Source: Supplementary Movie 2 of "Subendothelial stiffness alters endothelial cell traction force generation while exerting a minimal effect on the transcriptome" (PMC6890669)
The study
The authors grow two human endothelial cell types as confluent monolayers on soft or stiff collagen I-coated polyacrylamide hydrogels, and compare the forces the cells exert on the gel and their gene expression. They also test the effect of adding the cytokine TGF-β2.

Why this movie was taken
It is the stiff-gel (35 kPa) part of the TGF-β2 test in HUVEC (primary human umbilical vein endothelial cells). Top row: vehicle control. Bottom row: 1 ng/mL recombinant TGF-β2, added 24 h before imaging. Left: map of gel deformation size, from displacement of fluorescent beads in the gel (black to yellow, 0-0.25 µm). Right: traction stress calculated from it (dark blue to yellow, 0-200 Pa). These are computed maps; the cells themselves are not shown. The printed clock, time after addition, runs from 24.00 to 27.17 h over 39 frames, about 5 min per frame (the methods state 10 min). Scale bar 20 µm.

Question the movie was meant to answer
Does TGF-β2 affect how HUVEC monolayers deform and pull on a stiff gel, in size, spatial pattern or change over time?

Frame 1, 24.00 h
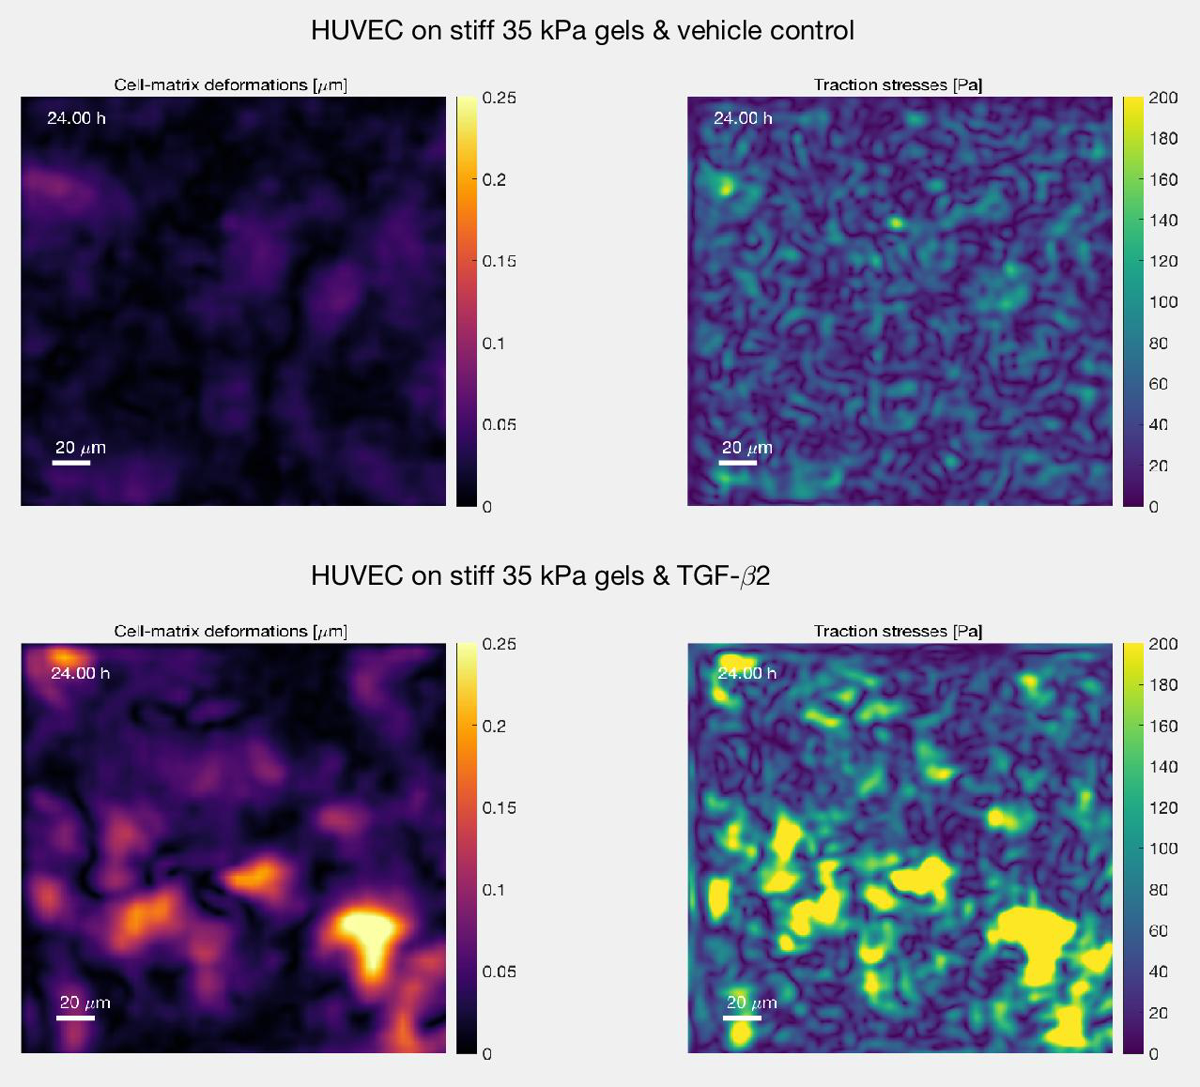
HUVEC in a confluent monolayer grip collagen I through integrin-based focal adhesions, and myosin II pulling on actin stress fibres loads those adhesions and drags the gel inward. VE-cadherin junctions carry part of the tension between neighbours, so the gel feels only the force the cells do not balance among themselves. At 35 kPa, even substantial pulls move the beads by only fractions of a micrometre. TGF-β2 signals through receptor kinases to Smads and, in many cells, also to Rho/ROCK. A day of exposure leaves time for new contractile and adhesion proteins to be made, so the experiment tests an established state rather than an immediate response.

At 24 h, control cells barely deform the gel: displacement is mostly below 0.05 µm, with a few faint patches below about 0.1 µm. Their fine traction mesh, mostly under 100 Pa, is probably largely bead-tracking noise. The TGF-β2-treated monolayer pulls much harder in discrete patches, several beyond 200 Pa and the strongest displacing the gel by at least 0.25 µm. These patches span roughly 10-40 µm, the scale of a cell or part of one, while other regions stay quiet, so strong pulling is local rather than uniform. With one field per condition and no earlier baseline, local variation could contribute to the difference.

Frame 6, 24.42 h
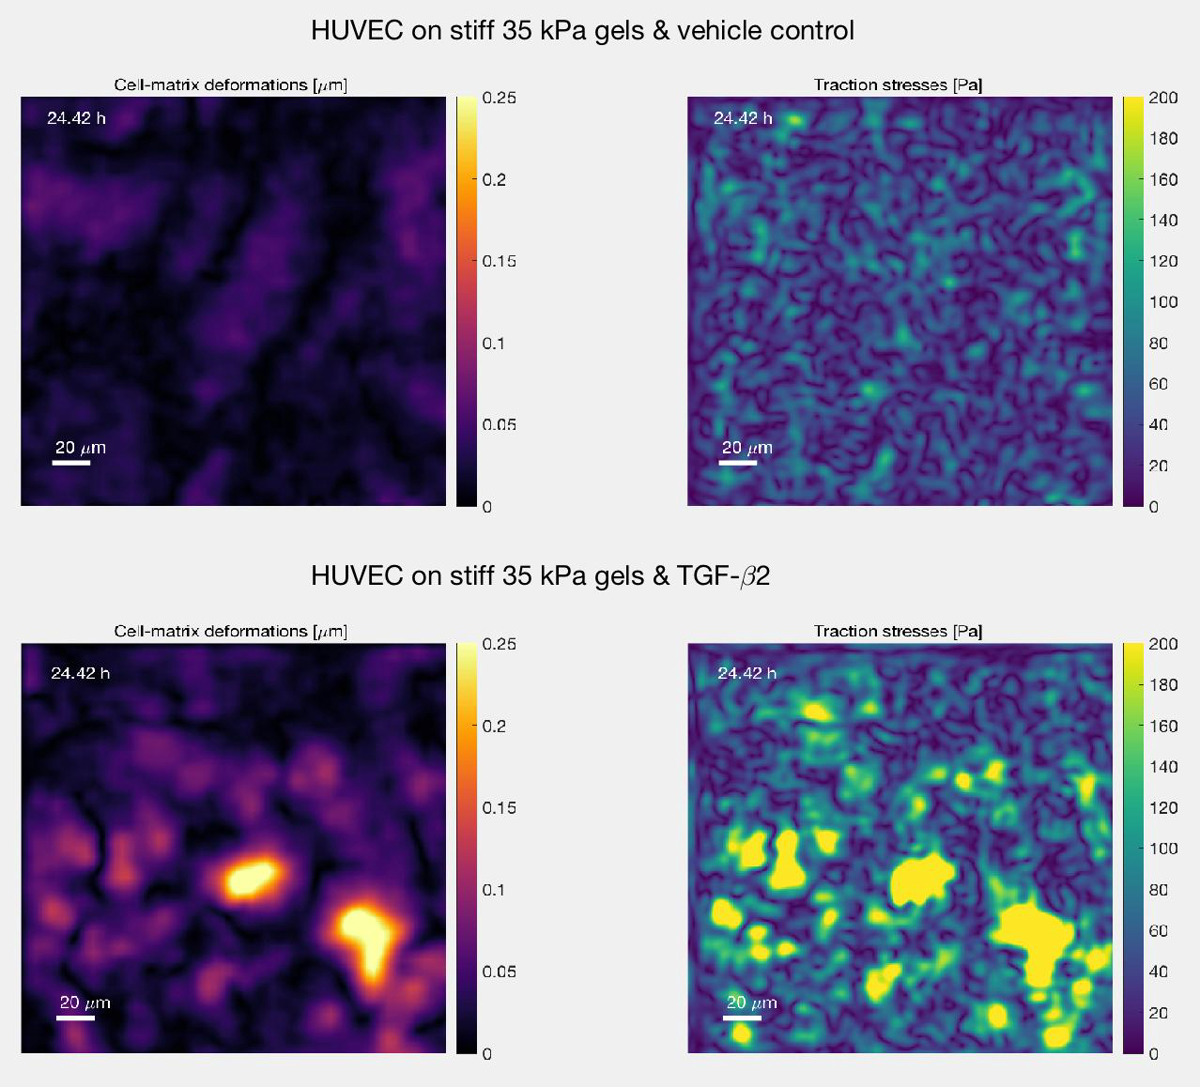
The TGF-β2-treated cells redistribute their pull within minutes while keeping the overall pattern of strong, local contraction. The patch in the middle of the monolayer rises from about 0.2 µm to at least 0.25 µm by 24.17 h and then holds, while a patch roughly 60 µm away, about a cell length, fades from around 0.19 µm to near its surroundings over the same ten minutes. The strongest patch stays in place, although saturation of the scale hides any change in its peak.

Such speed suggests changes in myosin activity or adhesion turnover, probably through Rho/ROCK, within machinery already built during the day of TGF-β2. The paired rise and fall could mean load passing between neighbours through junctions, but two independent changes would look the same. Another patch disappears between 24.25 and 24.42 h, mostly within five minutes, perhaps by adhesion release, though it sits at the map's edge, where the calculation is least reliable.

Control cells remain weakly coupled to the gel, with no lasting hotspot.

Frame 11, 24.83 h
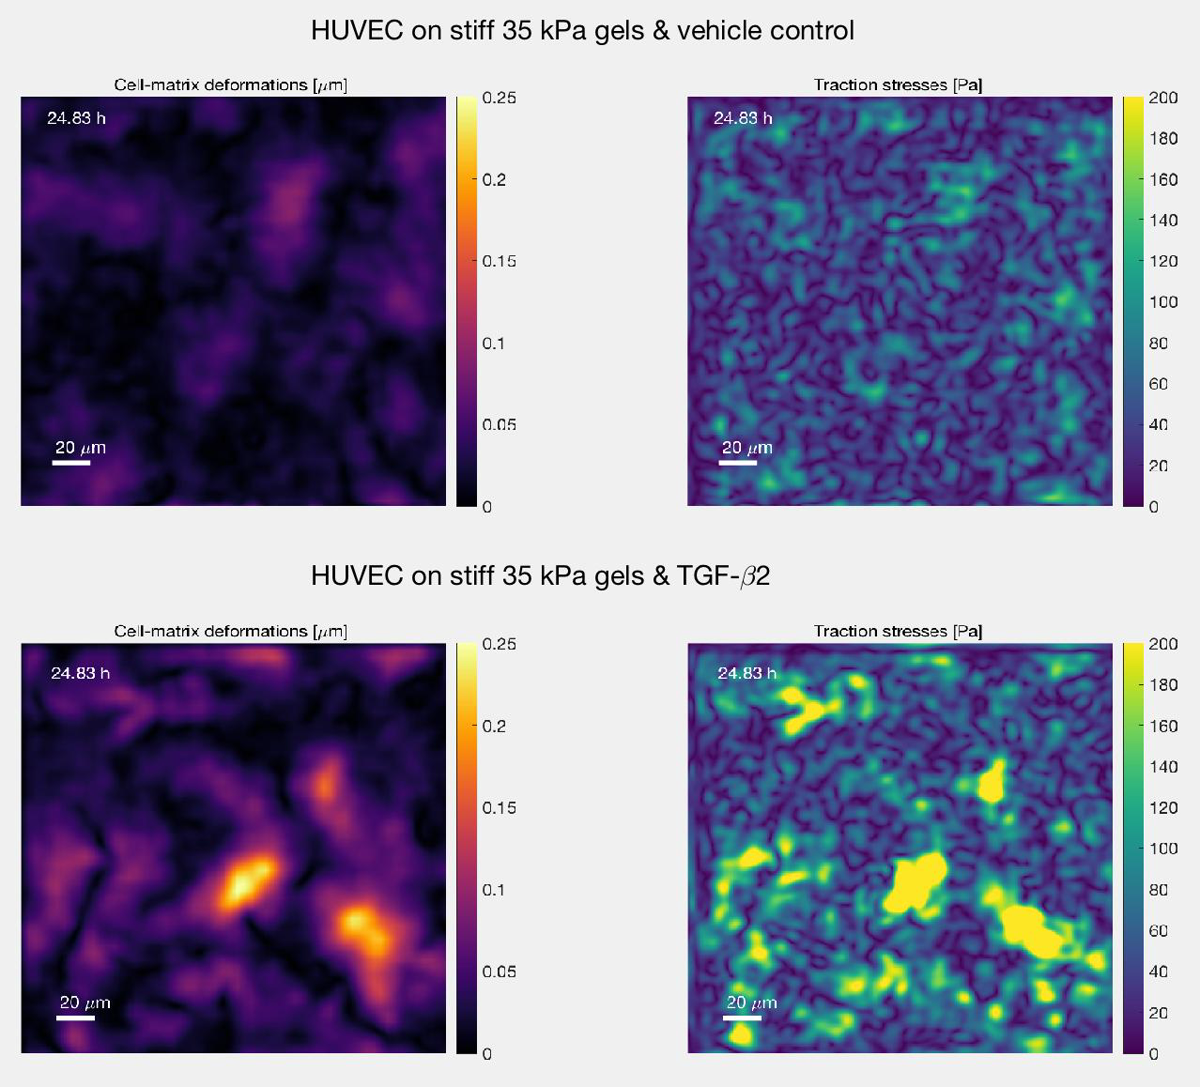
The TGF-β2-treated cells relax overall while a new contractile site builds: the share of the field pulling near or above 200 Pa drops from about 6% to 4%. Most of the loss is at the strongest patch, which leaves saturation at 24.58 h, then stays near 0.23 µm over a shrinking area, with traction still above 200 Pa. Since the elastic gel springs back when pull drops, this reads as lower myosin tension or loss of some adhesions, not full detachment.

From about 24.58 h, a patch some 70 µm from the central one climbs gradually from roughly 0.1 to 0.16 µm, with traction above 200 Pa. The central patch stays near saturation, elongating along one axis, perhaps as stress fibres align, and weakens slightly only at the end. Load transfer remains possible but would be partial, because the gain is smaller than the loss.

Control cells pull weakly but not randomly: one faint patch peaks at 0.08 µm at 24.58 h and fades, while another strengthens to about 0.09 µm over matching traction of up to about 150 Pa, so some of their signal is probably real contraction, not noise.

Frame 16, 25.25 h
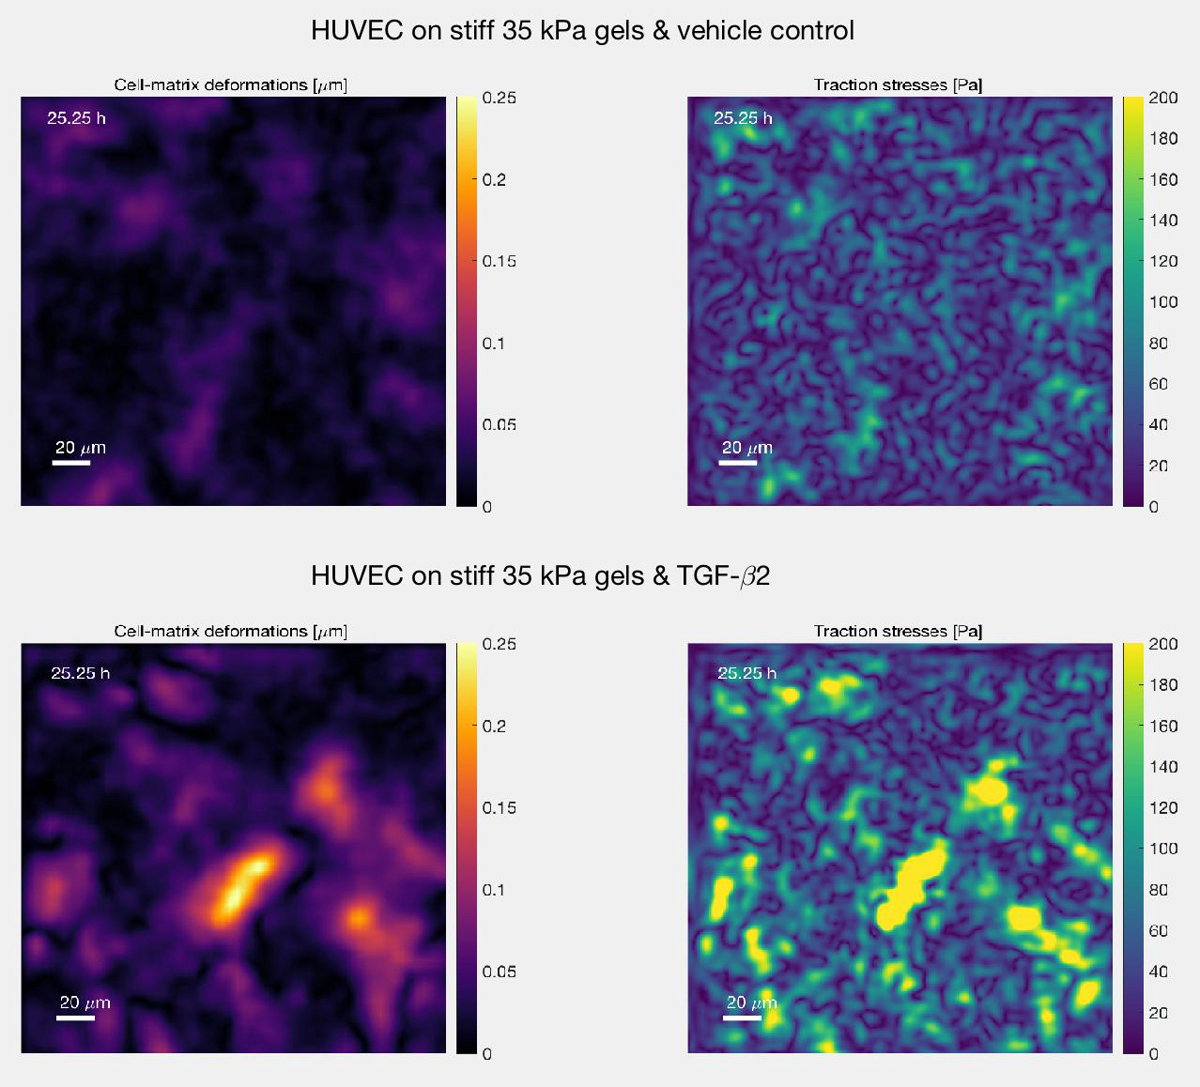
The TGF-β2-treated cells concentrate their pull along one axis at the central site while the once-strongest site keeps letting go. The central patch dips to about 0.23 µm around 24.92-25.00 h, then recovers to near 0.25 µm and lengthens by roughly a third, to about 50 µm, with its traction following the same line. This supports the stress-fibre idea: parallel bundles may be recruiting myosin or adding adhesions along their length, although no actin is imaged.

The former leader shrinks to a small core, holding near 0.23 µm until 25.08 h and then falling to 0.20 µm, and its traction breaks into separate clumps above 200 Pa, as if adhesions are unloading piecemeal. The central dip came without a matching rise there, so simple load exchange explains only part of the behaviour.

The control cells make their strongest pulls so far, then lose them. Their best patch rises to about 0.10 µm with nearly 200 Pa by 25.00 h and fades to about 0.06 µm. An edge patch then reaches 0.11 µm and 200 Pa at 25.08-25.17 h, and falls by nearly half within five minutes. Control contraction is thus probably real but brief, whereas treated cells sustain strong sites for over an hour.

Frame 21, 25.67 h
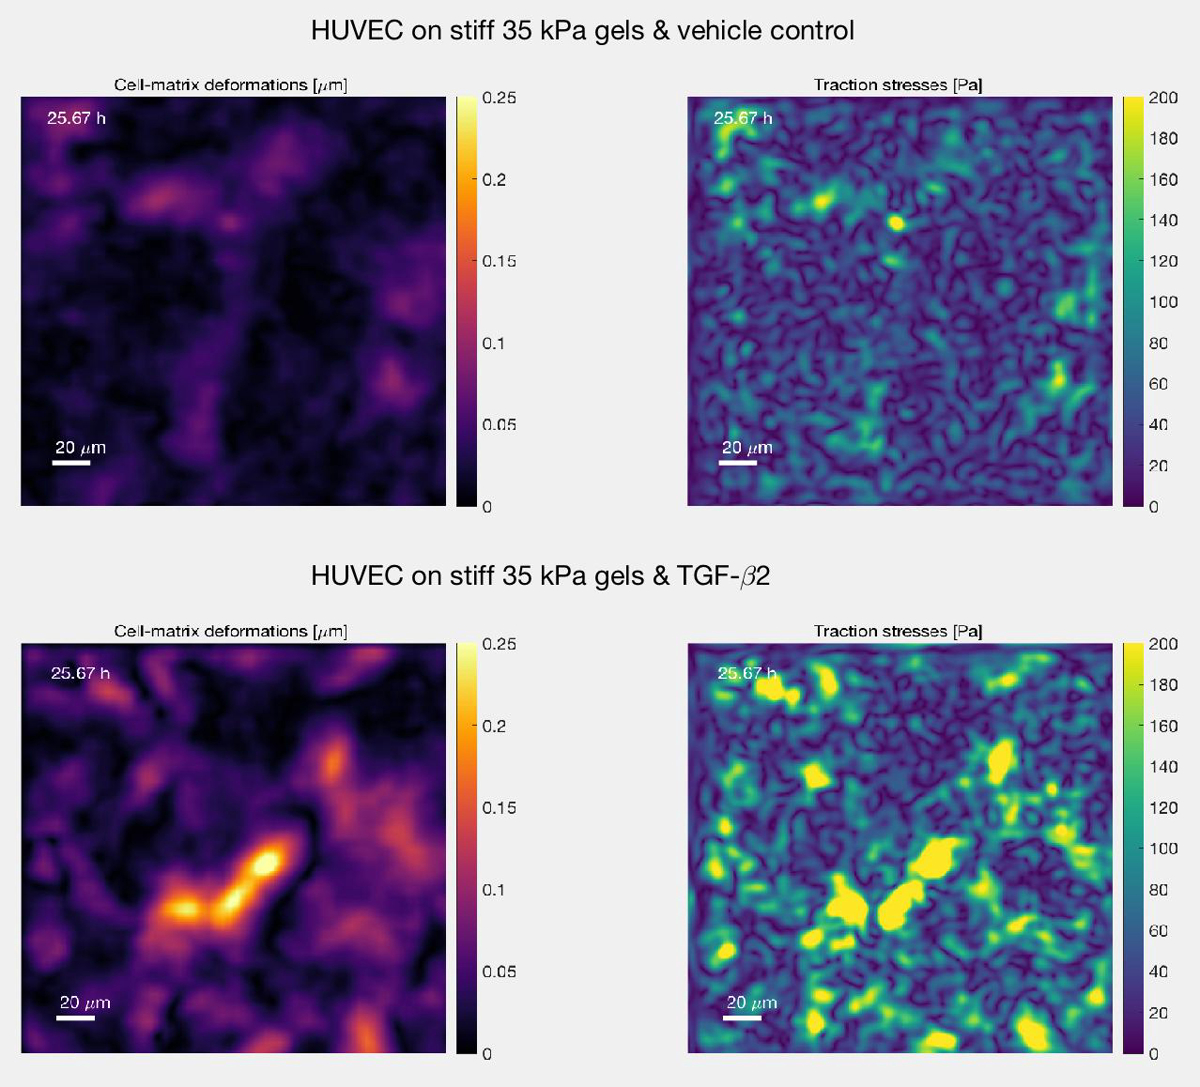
The TGF-β2-treated cells pass through a trough in pulling and then rebuild it in new places. The share of the field near or above 200 Pa bottoms out at about 2.4% at 25.42 h, as the former leader drops from 0.20 to about 0.11 µm and loses its compact core, then recovers to about 4%. Next to one end of the central site, a new contractile site climbs from 25.42 h to over 0.2 µm. Its traction passes 200 Pa but stays separated from the central one by a narrow low-stress gap, suggesting a distinct adhesion cluster, in the same cell or a neighbour. The central site's far end is near saturation from 25.33 h, and the site 65-70 µm away dips and recovers with the field. Loss and gain overlap in time, but the gains come mostly after the trough, so simultaneous load transfer is at best part of the story.

The control cells stay weak, yet one patch loads to about 0.1 µm and nearly 200 Pa by 25.67 h. From 25.42 h a pinpoint traction focus also reaches 200 Pa, with only about 0.08 µm displacement. It may be a small adhesion cluster, but the same spot read about 180 Pa at 24.00 h, so a bead-tracking error is at least as likely.

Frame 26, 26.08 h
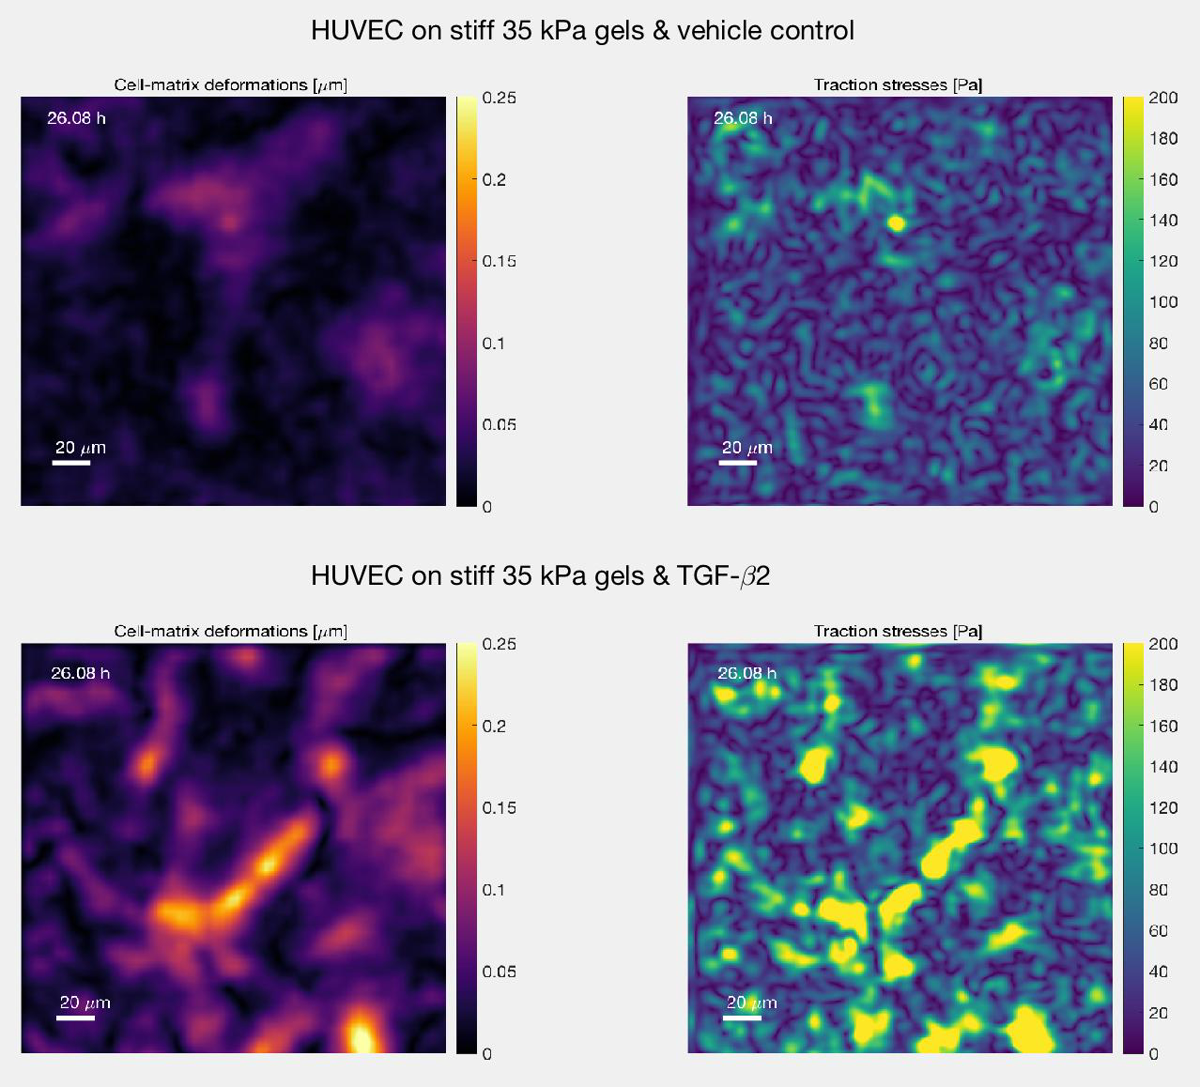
The TGF-β2-treated cells spread the central pull along a longer line, about 100 µm including the adjacent site, while building strong grip elsewhere. The far margin advances about 10 µm toward the site 65 µm away, and the peak eases from saturation at 25.83 h to about 0.24 µm as the line narrows, probably because new adhesions load along the axis and share the tension. Traction meanwhile splits: in mid-line it falls from about 160 Pa to below 100 Pa by 25.92 h, leaving two segments above 200 Pa. The gel between them stays displaced, so both segments probably pull the same way. The adjacent site saturates at 25.75-25.83 h, then eases to about 0.2 µm and broadens into several branches.

Two other sites strengthen, one to about 0.17 µm and another from about 0.16 µm to saturation. The latter sits at the map's edge, where its size is less certain, and some 100 µm from the central site, making direct load transfer hard to argue. Probably several cells regulate contraction semi-independently.

Control cells now hold a faint patch tens of micrometres wide, so their contraction is not always brief. The pinpoint inside it peaks near 0.13 µm at 25.92 h and has kept its position for 40 minutes, which fits a stable adhesion or a fixed tracking error.

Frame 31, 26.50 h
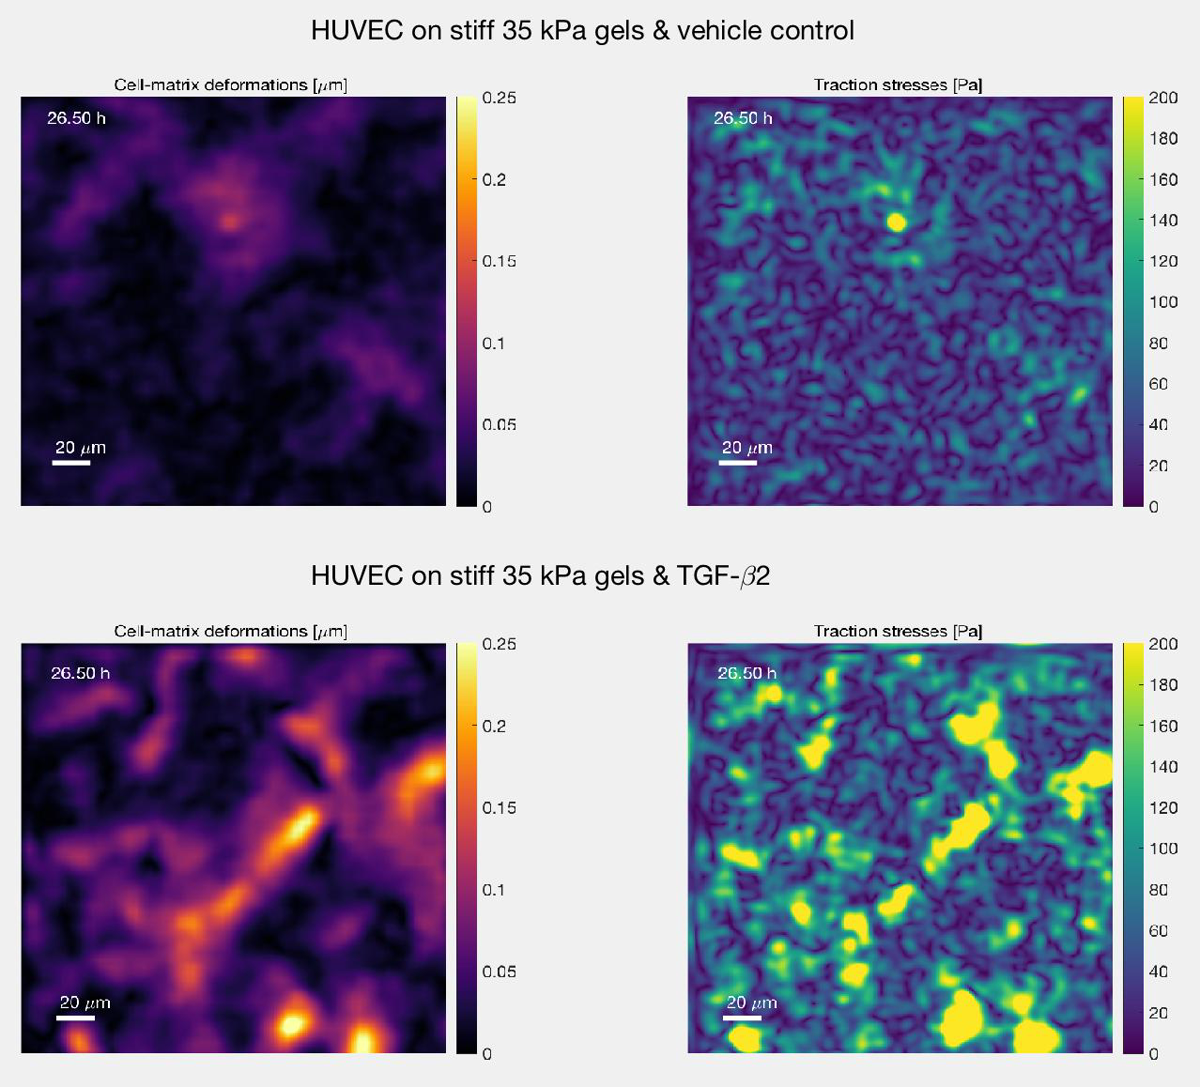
The TGF-β2-treated cells shift their central pull toward one end of its axis while recruiting strong grip at other sites. The central site's far end saturates from about 26.25 h and its margin advances another 10 µm, as the branched site beyond its opposite end weakens from about 0.22 to 0.18 µm, so load on this line becomes more one-sided. Across a narrow band of almost unmoved gel, the facing site peaks with it near 0.23 µm, then stretches away and eases to about 0.15 µm. Displacement can cancel where opposing pulls meet, so the two may be ends of one contractile cell or of coupled neighbours, but the maps show size without direction.

Three more sites build over about 20 minutes, one to saturation near the already strong edge site, and two others at edges, to about 0.23 and 0.18 µm. Turnover of sites thus continues without general relaxation, and strongly pulled area is back near its level at 24 h.

Control cells lose one faint patch together with its traction by about 26.33 h, again suggesting brief real contraction, while their broad patch persists and its pinpoint stays fixed in place.

